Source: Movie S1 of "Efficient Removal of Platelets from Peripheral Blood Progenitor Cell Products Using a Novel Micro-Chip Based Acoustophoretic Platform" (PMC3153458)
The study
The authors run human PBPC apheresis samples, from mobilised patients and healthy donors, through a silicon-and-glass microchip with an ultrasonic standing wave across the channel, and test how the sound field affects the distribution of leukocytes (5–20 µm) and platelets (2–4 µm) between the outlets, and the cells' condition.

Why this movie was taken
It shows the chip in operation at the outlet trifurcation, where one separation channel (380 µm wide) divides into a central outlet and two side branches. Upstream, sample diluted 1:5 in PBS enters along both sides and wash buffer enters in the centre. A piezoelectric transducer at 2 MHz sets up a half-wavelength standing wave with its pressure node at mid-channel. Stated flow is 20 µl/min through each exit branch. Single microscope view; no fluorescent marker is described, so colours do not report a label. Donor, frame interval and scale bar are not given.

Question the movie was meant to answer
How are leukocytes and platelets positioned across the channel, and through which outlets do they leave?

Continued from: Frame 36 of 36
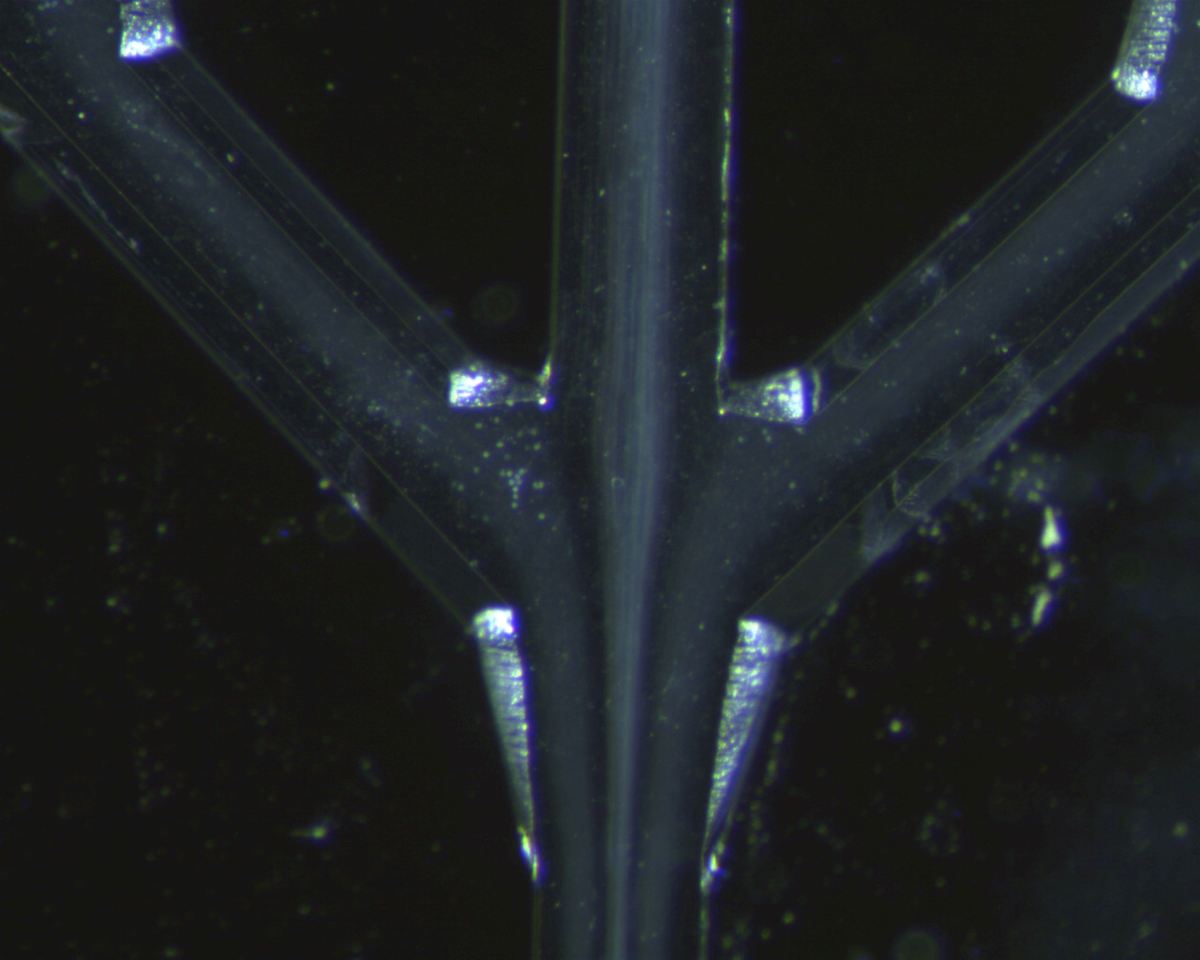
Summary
Human blood cells from the diluted apheresis product are sorted across a laminar stream before it divides. They entered along the sides, with buffer in the middle, yet a narrow, light-scattering stream leaves along the midline. These cells, probably mostly leukocytes, must therefore have crossed into the buffer upstream. A sideways acoustic force towards the pressure node is the likely cause: for cells of similar density and compressibility, migration speed rises roughly with diameter squared, so platelets lag behind.

The pattern is established in frame 1 and persists through frame 36; the frame interval is unknown. The midline stream enters the central outlet, and two dimmer, smoother streams, probably platelet-rich, enter the side branches. The midline stream widens about threefold where flow divides, as expected when two thirds of the fluid leaves sideways, and it brightens slowly, most in the central outlet around frame 31, probably as more focused cells pass. The gaps between streams are cell-poor but not empty. A faint haze repeatedly enters along both walls of the central outlet (frames 2–3, 10–12, 16–17, 20–21, 24–25 and 28–30) and clears between. Particles at the left branch entrance stay fixed throughout, so they are probably attached.

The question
The movie answers this partly. It clearly shows one group of cells at mid-channel leaving centrally, and another on both sides leaving mainly by the side branches. Frames 1, 12, 18, 29 and 36 all show this split. Leukocytes in the centre and platelets at the sides is the likeliest reading, given the expected size dependence, but no label confirms it, and moving cells are too blurred to size. Residual red cells could also be central, since their acoustic mobility in PBS overlaps that of leukocytes [PMC5719459]. The separation does not look complete: some of the lateral cells appear to leave centrally from time to time. Without a sound-off comparison, the movie does not itself prove that ultrasound caused the focusing. Purity, recovery and cell condition cannot be judged.

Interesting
1. The haze along the central outlet's two walls rises and falls together, and each change passes from the junction into the outlet about one frame later. It is probably platelets from the lateral streams' inner edges, so the flow divides close to those edges. Confidence is high that material is carried there and moderate that it is platelets. A pulsing feed, a shifting flow split or varying acoustic force could cause it. Label CD61 and CD45, record pump and transducer output, and lower the central outflow. Separate thin streaks, seen mainly on the left (clear in frames 9, 24, 27 and 29), may be late-focusing lymphocytes or red cells, though illumination may bias the sides.

2. The lateral streams leave a cell-poor margin of roughly 60–75 µm along each wall, although sample entered there. Platelets have probably been pushed part of the way to the node, so stronger sound could recover more leukocytes yet bring in more platelets. Confidence is moderate, because shading near the walls could contribute. Compare lateral position with sound off and at several drive voltages.

3. A Y-shaped cluster and nearby particles keep their positions from frame 1 to 36, near the blunt divider on the left. Attachment is fairly certain; their identity as leukocytes or platelet aggregates is a guess. If they are activated platelets, they could seed further aggregation. Stain CD61 and CD62P, compare coated channels, and image for longer.

